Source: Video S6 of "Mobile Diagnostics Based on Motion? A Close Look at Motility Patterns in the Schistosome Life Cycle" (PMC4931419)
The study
The authors examine video recordings of life stages of the parasite Schistosoma mansoni, and of two harmless model organisms, to ask whether movement patterns analysed by computer vision could help diagnose infection.

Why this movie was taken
It is part of the description of movement in adult worms, which came from experimentally infected mice. Live adults are kept in vitro in nutrient solution containing RPMI and red blood cells. Adults have an anterior and a posterior sucker, and a closed-end intestine; males and females differ in shape. The female worm is of particular interest here. No drug treatment, stain or fluorescent marker is described for this movie. Single panel, light microscopy with a 4× objective (40× magnification), digitized from VHS tape. Stated recording rate 15.63 frames per second; the file contains many repeated frames. No clock or scale bar is visible.

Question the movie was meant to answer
What movements can be seen in the adult worms and inside the female's body, and do any have a regular rhythm?

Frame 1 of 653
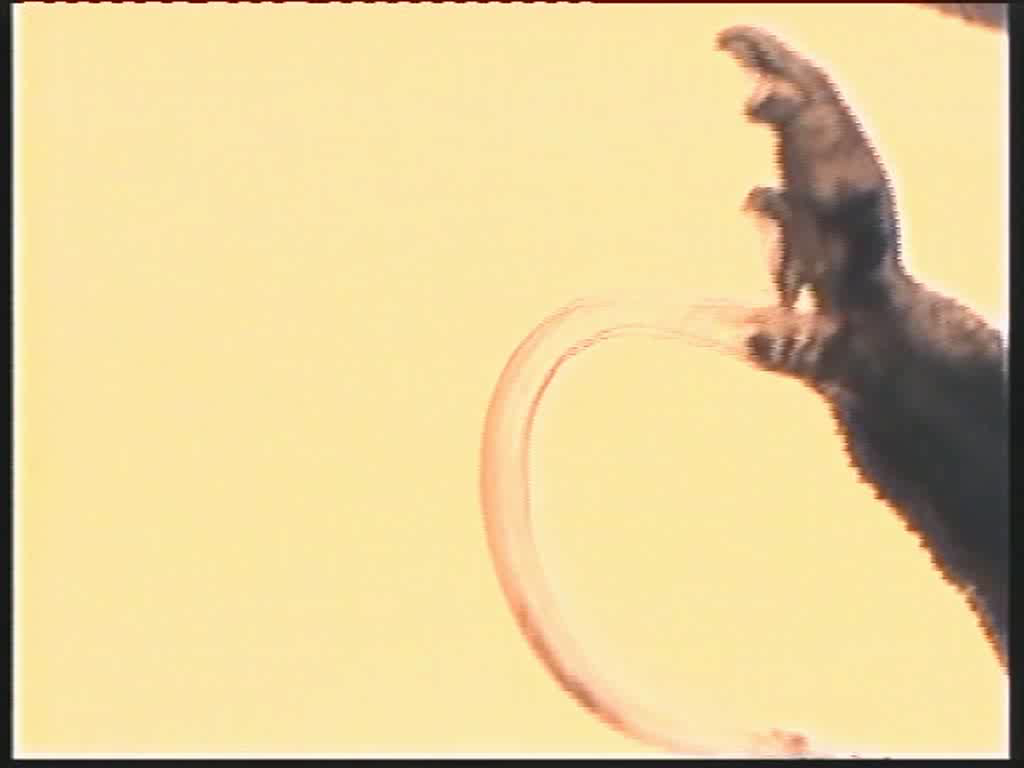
A male and a female *Schistosoma mansoni* appear to be paired here. The stout, dark worm is probably the male: his front end carries the oral sucker at the tip and a projecting ventral sucker behind it, and his flattened body folds into the gynecophoral canal that holds the female. She appears as the slender, translucent body looping out just behind his suckers, where dark bands mark her exit. In pairs generally, the male supplies most of the muscle for gripping and moving, while the female feeds on blood and makes eggs. Circular, longitudinal and other muscle fibres bend and stretch both worms. Because the gut is closed at its far end, gut muscle must mix the blood meal and return the waste, including dark haem pigment, through the mouth.

The movie asks which of these body and internal movements can be seen, and whether any keeps a regular rhythm. At the start, the female holds a smooth, wide arc of fairly even calibre, with no obvious local constriction. Her pale, pigment-poor tissue suggests this is her anterior part. The small knob near its far end is probably her ventral sucker, with her head beyond it at the edge of view. Light passes through her, so internal movement could be visible; the male is too thick and opaque for that. One frame cannot show motion or rhythm.

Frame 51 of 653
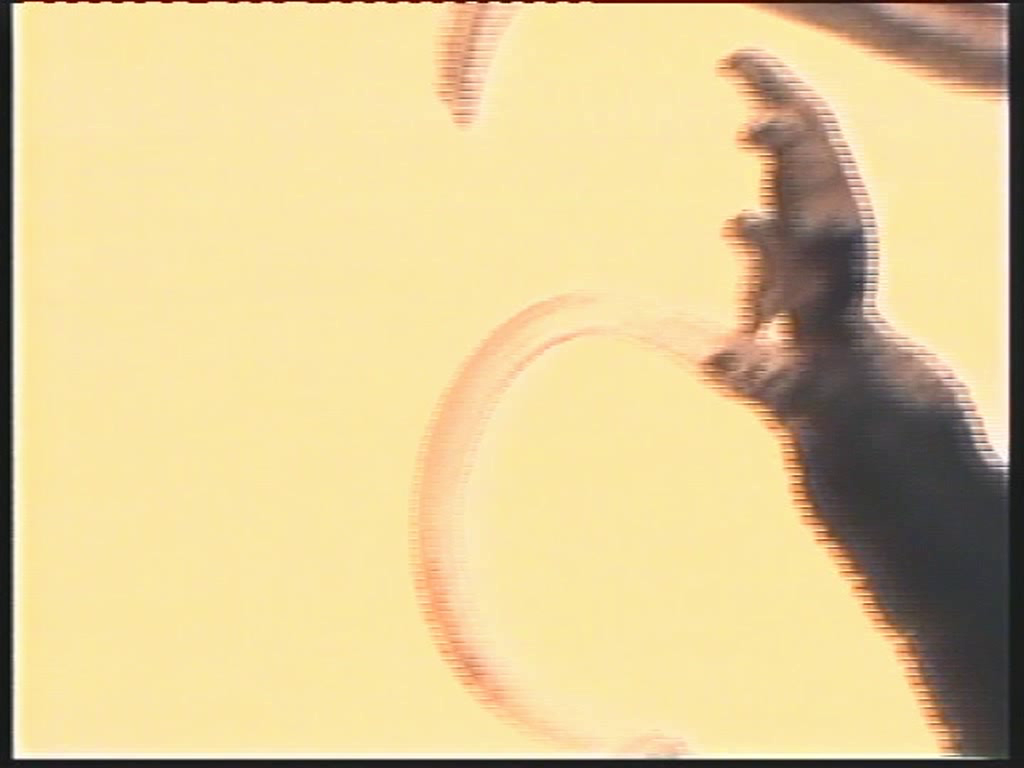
The female curls her front end in toward the male and then lets it open again, while he keeps his grip on her. Her head rises to its highest point about midway through the interval, then sinks back. Muscle shortening along the inner side of the bend, followed by relaxation, probably drives this. Her exit point stays just behind the male's ventral sucker throughout, so he anchors her while her free part explores. One swing and return is not yet a rhythm.

Her head extends beyond the ventral sucker and ends in a cleft tip that is likely the open oral sucker. Dark patches behind her ventral sucker fit blood pigment in her gut, and the dark blocks at her exit, split by pale bands, also appear to lie inside her, but no wave of movement along the gut can be followed.

Near the end, the pair shifts abruptly, possibly because the view moved, and another worm's tapered end enters nearby.

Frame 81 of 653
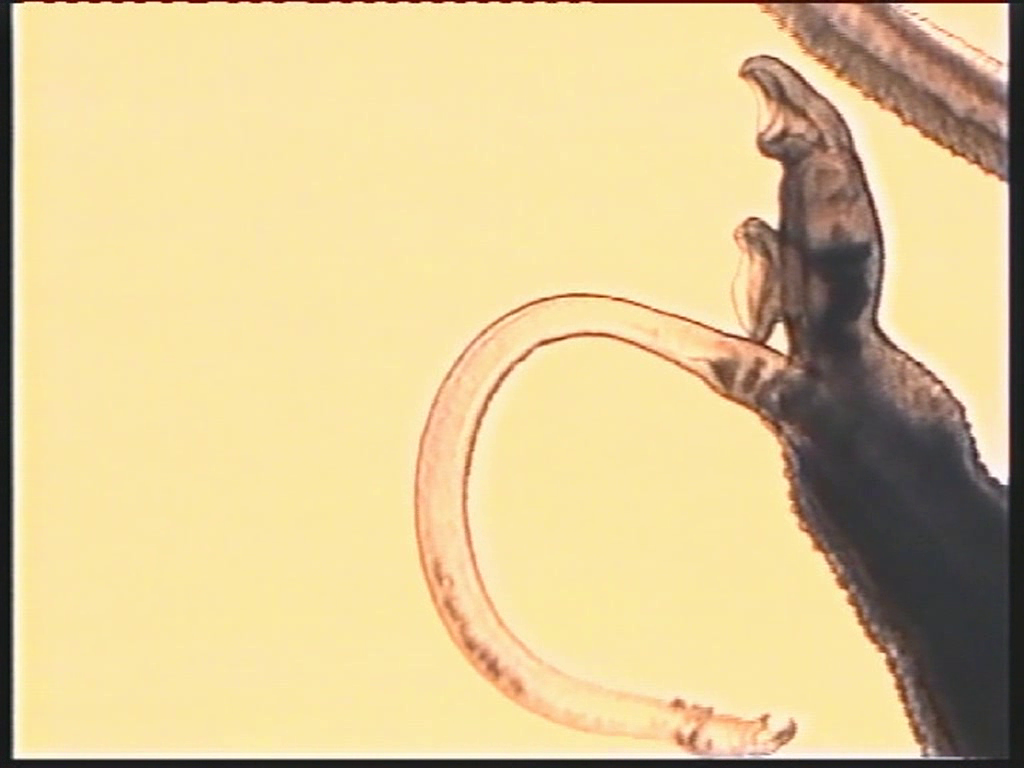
The female begins a second, gentler curl. Her head end rises back toward the male while his head and her exit point stay nearly still, so this is her own bending rather than drift of the pair. Longitudinal muscle on the inner side of her front end probably shortens slightly; the rest of her arc keeps its curve and width, suggesting steady tone. A second lift still does not establish a rhythm.

The male's oral sucker stays open and his stalked ventral sucker is cupped, with neither visibly attached. His fold alone appears to hold her. His roughened surface fits the tubercles known from males, and the neighbour's similar edge suggests another male; that worm swings farther in alongside the pair, while the tapered end vanishes early.

Pigment clumps now stand out in the female's front part and where she leaves the male, probably blood residue in her gut. They emerge as focus sharpens, so they do not demonstrate gut flow or peristalsis.

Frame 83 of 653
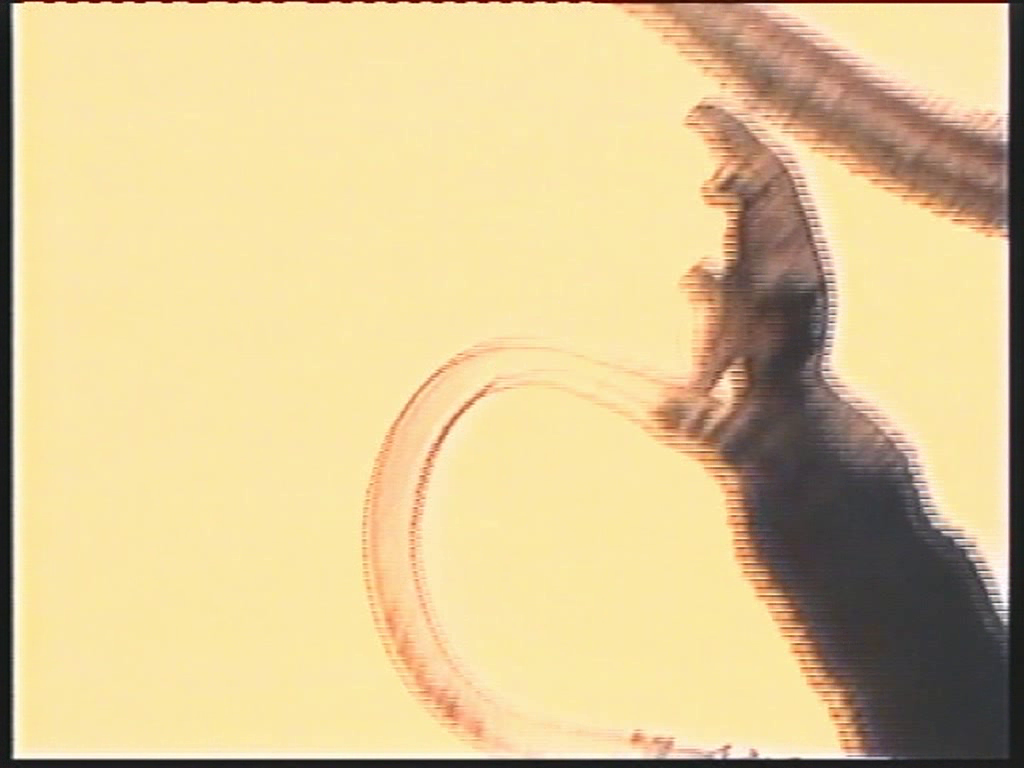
Neither worm clearly makes a new movement in this brief interval. The male's head, the female's loop and the neighbouring worm are all displaced in nearly the same direction and by a similar distance. Worms bending under their own muscles would not move together like that, so a moved stage or dish is the likeliest cause. The step supports the earlier suspicion that the pair's first abrupt shift was also a movement of the view, and neither should be counted in any rhythm.

The pair's posture survives the jolt. The male keeps his oral sucker open, and the female stays in his fold with her loop much as before, consistent with his sustained grip and her steady muscle tone. The gap between his ventral sucker's stalk and her exit point looks larger, perhaps a slight shift of either worm, but motion blur makes this uncertain. Her head is now at the edge of view, so the second curl cannot be timed reliably.

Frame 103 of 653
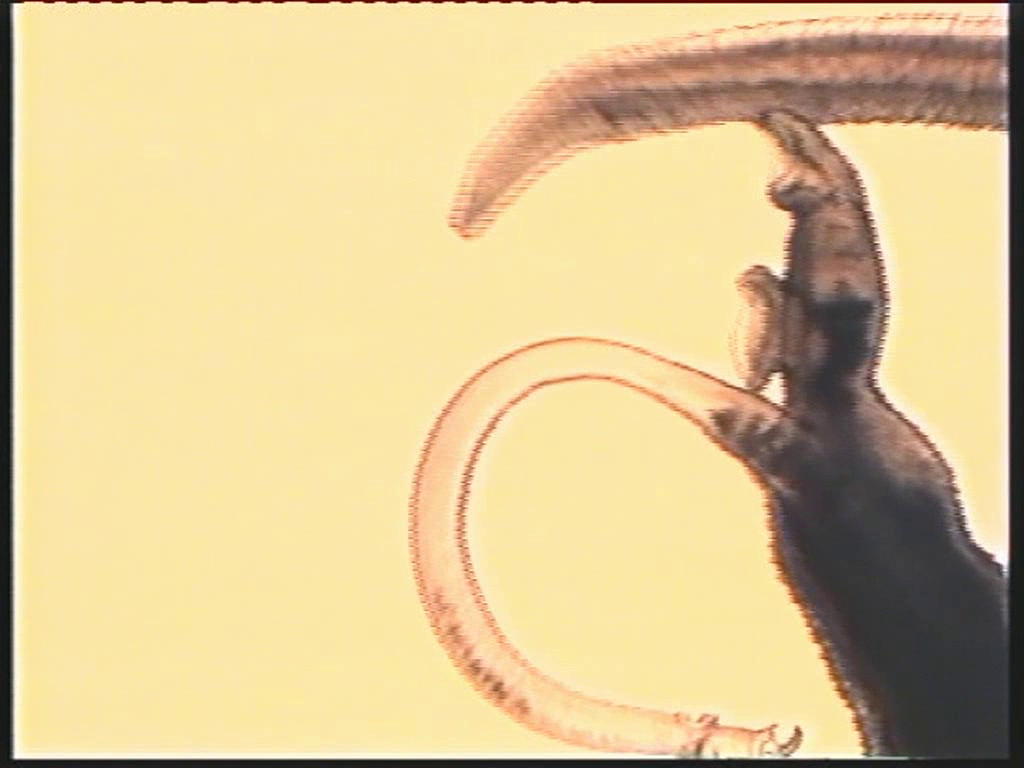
The neighbouring worm makes the clearest movement here. Its tapered end sweeps in past the male's head and hooks down toward the female's loop, while the trunk behind it swings from a slant to lying nearly straight across his front end. The pair meanwhile slides steadily back sideways, about as far as the earlier jolt had carried it, but hardly moves in the direction the tail hooks, so this bend is the neighbour's own. Longitudinal muscle shortening on the inner side of the curve probably produces it. The bare, suckerless tip suggests a tail end.

The male's head tip ends against the neighbour's edge and tilts back slightly. That could be a light push or his own muscle, since the worms may simply overlap at different depths. Neither sucker visibly grips.

The female keeps her loop and her place in his fold, and her cleft head end lifts only slightly. The dark block beside his ventral sucker, probably blood pigment in his gut, keeps a sharp front edge and does not advance, and her clumps also hold their places. No gut wave or rhythm shows.

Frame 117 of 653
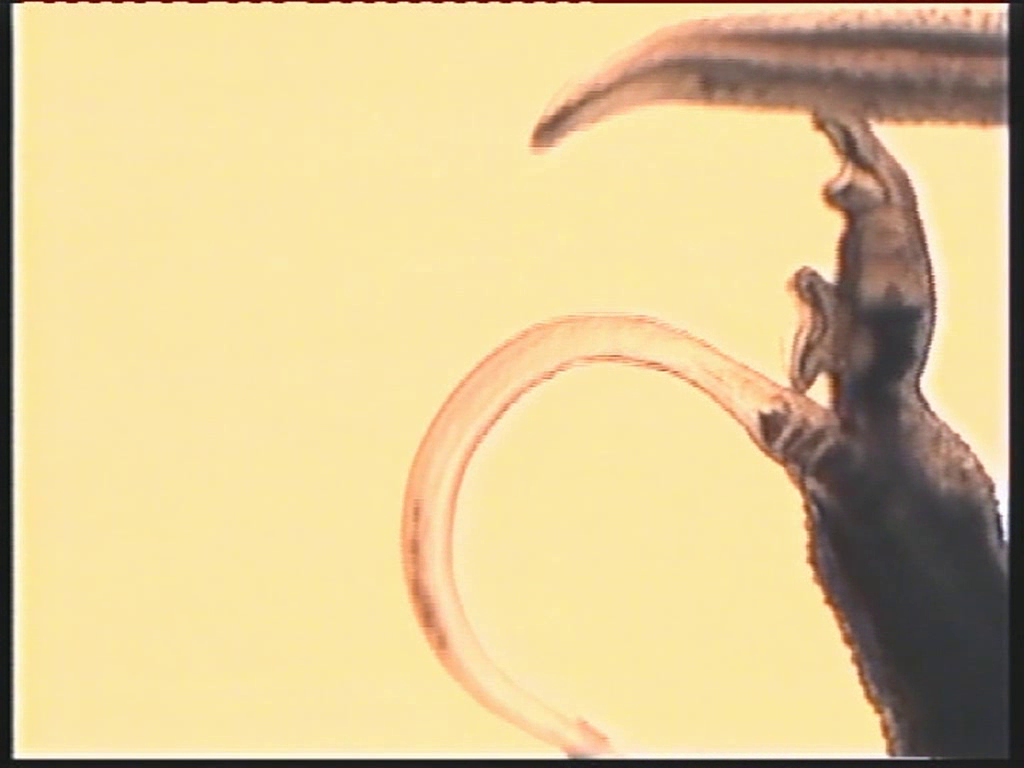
The female opens her curl again: her front part swings away from the male's trunk, carrying her head out of view and leaving her probable ventral sucker at the edge. The sweep is fastest mid-interval. Longitudinal muscle on the inner side of the bend probably relaxes while the outer side shortens. This completes a second curl and release, but the earlier jolt still prevents reliable timing.

Her gut pigment moves with this bend, keeping about the same distance from her ventral sucker, so it is carried by her body rather than flowing through the gut.

The male keeps hold of her, and his whole front end shifts away from her swinging side. His head moves only somewhat farther than his trunk, and the neighbour's trunk slides the same way, so a small lean is mixed with a larger movement of the pair or of the view. Her swing pushing against the fluid could contribute. His ventral sucker looks narrower, through cupping or turning, while his gut pigment keeps the same front edge.

The neighbour's tail dips slightly, then lifts and narrows, so its hook relaxes; the tail may also be rolling or folding its edges.

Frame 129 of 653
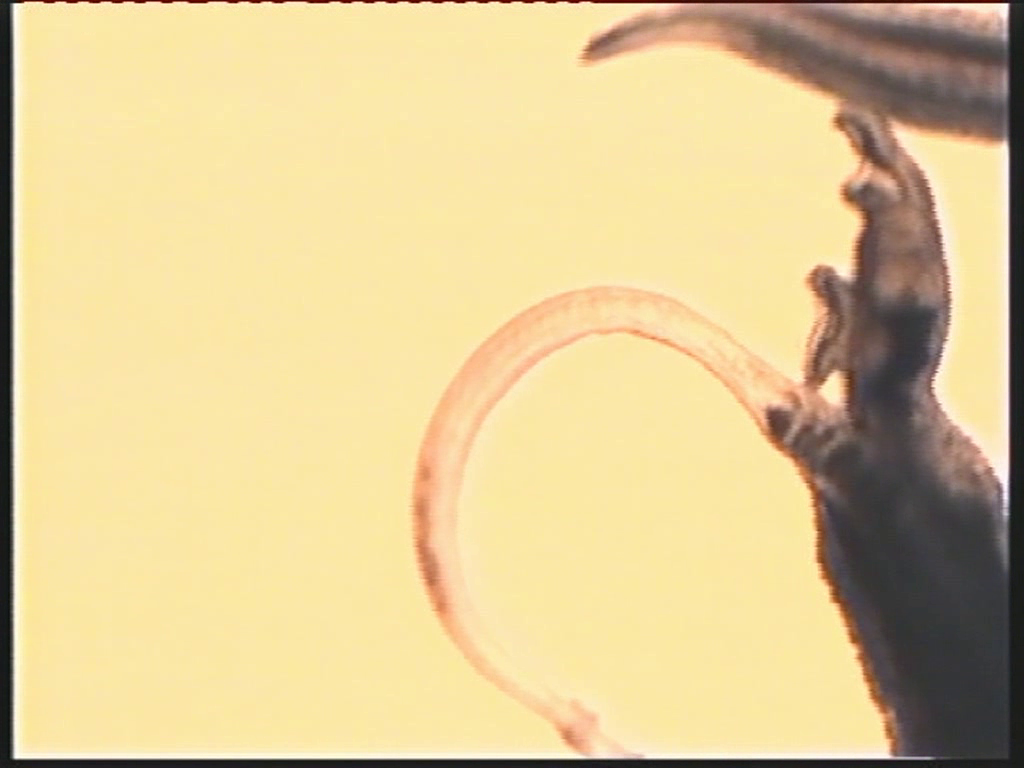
The female lifts her whole loop, with the crest of the arc rising steadily and leaving the male's fold at a steeper angle. Her probable ventral sucker comes back into view, but it does not swing toward his trunk, so this is not clearly a third curl. The male leans slightly away from her, his head moving more than his lower trunk. That turn would raise the attached loop, yet her arc rises farther than it seems to explain, so muscle near her exit point probably adds to the lift.

Her calibre stays even. Her gut pigment rises with her body and keeps about the same distance from the sucker, again passive transport rather than peristalsis. The male's pigment also holds its front edge.

The neighbour raises its tail continuously while its thicker trunk dips over the male's head, so it tilts as well as unbending. The trunk may nudge him into leaning, though his own muscle could do this. No movement yet repeats regularly enough to call rhythmic.

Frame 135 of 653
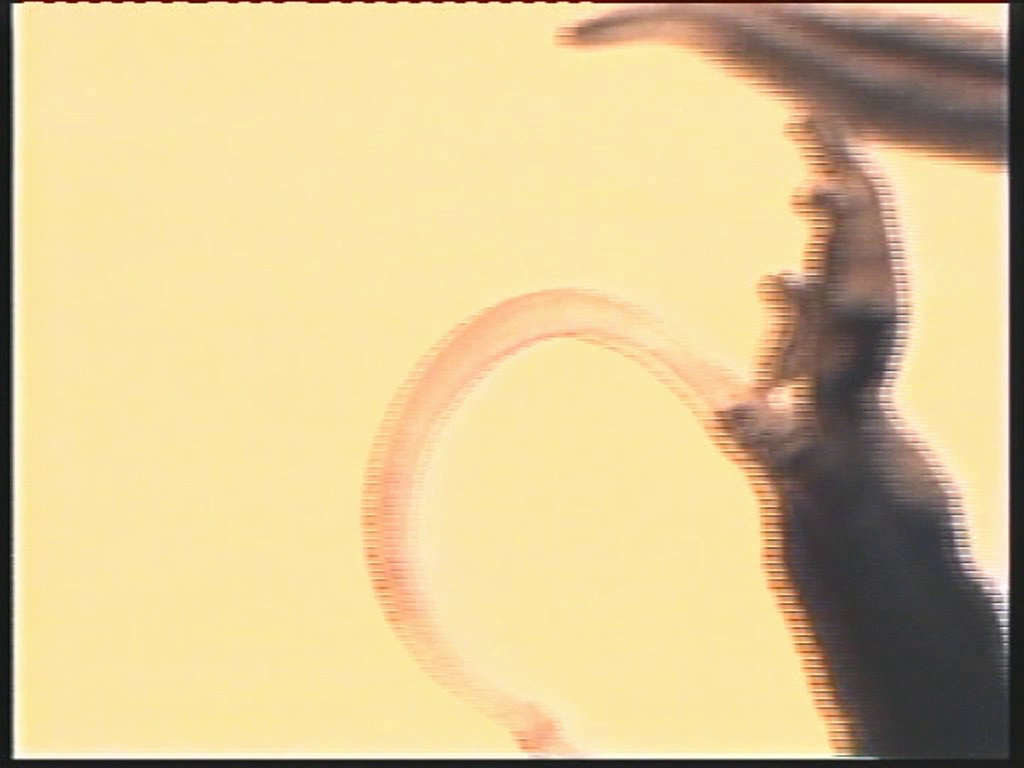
The pair keeps its posture while the neighbouring worm continues its own bend. The male's head and trunk, the female's whole arc and her probable ventral sucker all shift sideways by nearly the same amount, and her arc keeps its curve and width. If the male were dragging her, her soft free loop would probably lag or bend in the fluid, so a moved stage or dish is again the likelier cause, and this step should not count toward a rhythm. Steady tone in her muscle and his sustained hold would explain the unchanged pose.

The neighbour's tail shifts sideways only about half as far and also rises, while its thicker trunk dips further over the male's head. This continues its earlier tilt, probably by its own muscle. The male does not visibly lean further as the trunk lowers, which weakens the idea that it was nudging him.

The female's gut pigment stays at the same distance from her sucker until motion blur hides it, with no gut wave visible.

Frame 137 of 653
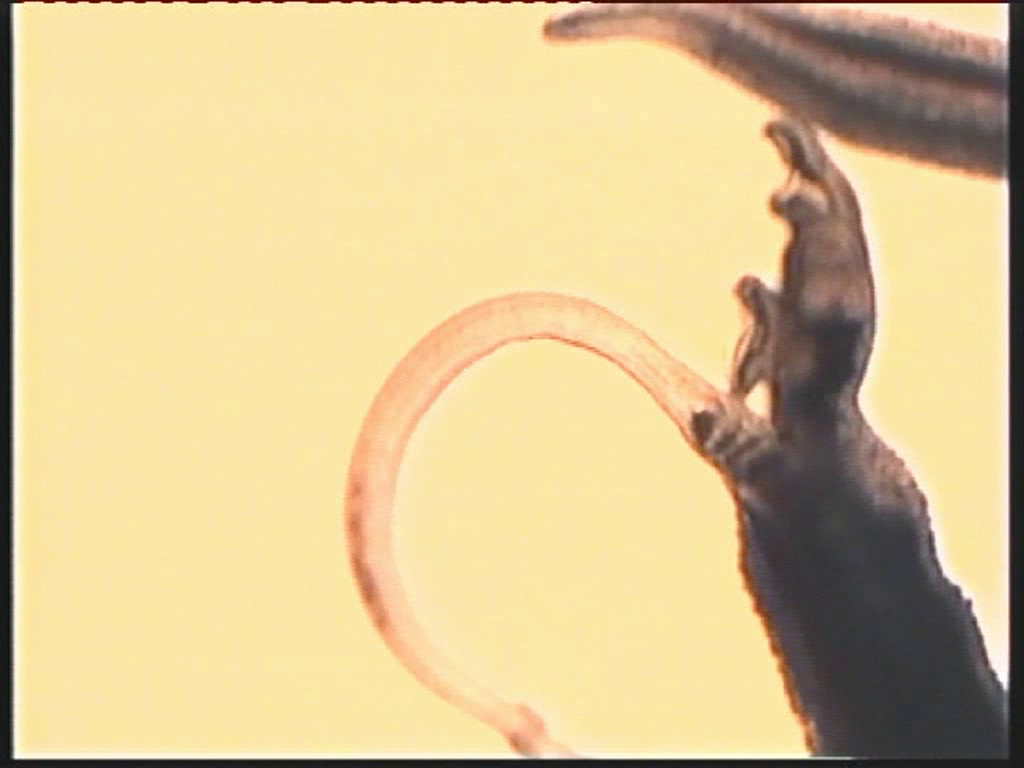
The pair holds its pose while the last of the sideways step carries it along. The male's head and trunk move together, and the female's whole loop goes the same way, keeping its curve and calibre. The slight differences in distance are within the motion blur of the earlier frame, so the stage or dish remains the likelier cause, and neither worm clearly adds a movement of its own. The neighbour's tail again shifts slightly less and edges upward as its trunk dips, so its slow tilt probably continues.

As the blur clears, the female's gut pigment reappears as a broken line along the outer side of her arc, still well behind her probable ventral sucker, with no sign of a gut wave. At her exit point, dark blocks split by pale bands lie inside her outline and probably hold gut contents too. The male's knobbly back strengthens the reading of tubercles. No rhythm can be read from so short a step.

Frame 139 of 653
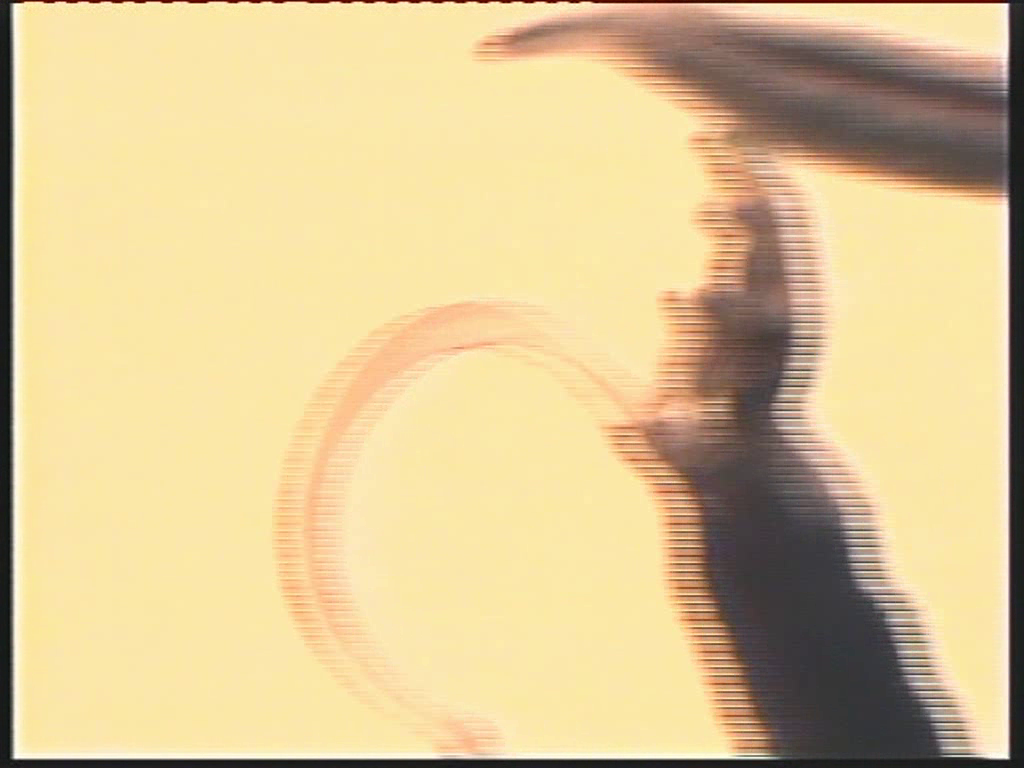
Neither the pair nor the neighbour clearly makes a movement of its own in this brief interval. The male's head and trunk, the female's loop and her probable ventral sucker all jump in the same direction by roughly similar distances. This time the neighbouring worm's tail jumps about as far too. Separate worms would be unlikely to match one another this closely by muscle, so this strengthens the reading of a moved stage or dish, and the jump should not count toward a rhythm.

The female keeps her broad arc and her place in the male's fold, consistent with steady muscle tone and his sustained grip. Her doubled, faded outline comes from motion during the video scan, not from a change in calibre. The neighbour's tail now drops along with its trunk instead of rising as before, so its earlier tilt may have paused, though the jolt could hide it. The female's gut pigment is lost in the blur, leaving peristalsis untestable here.

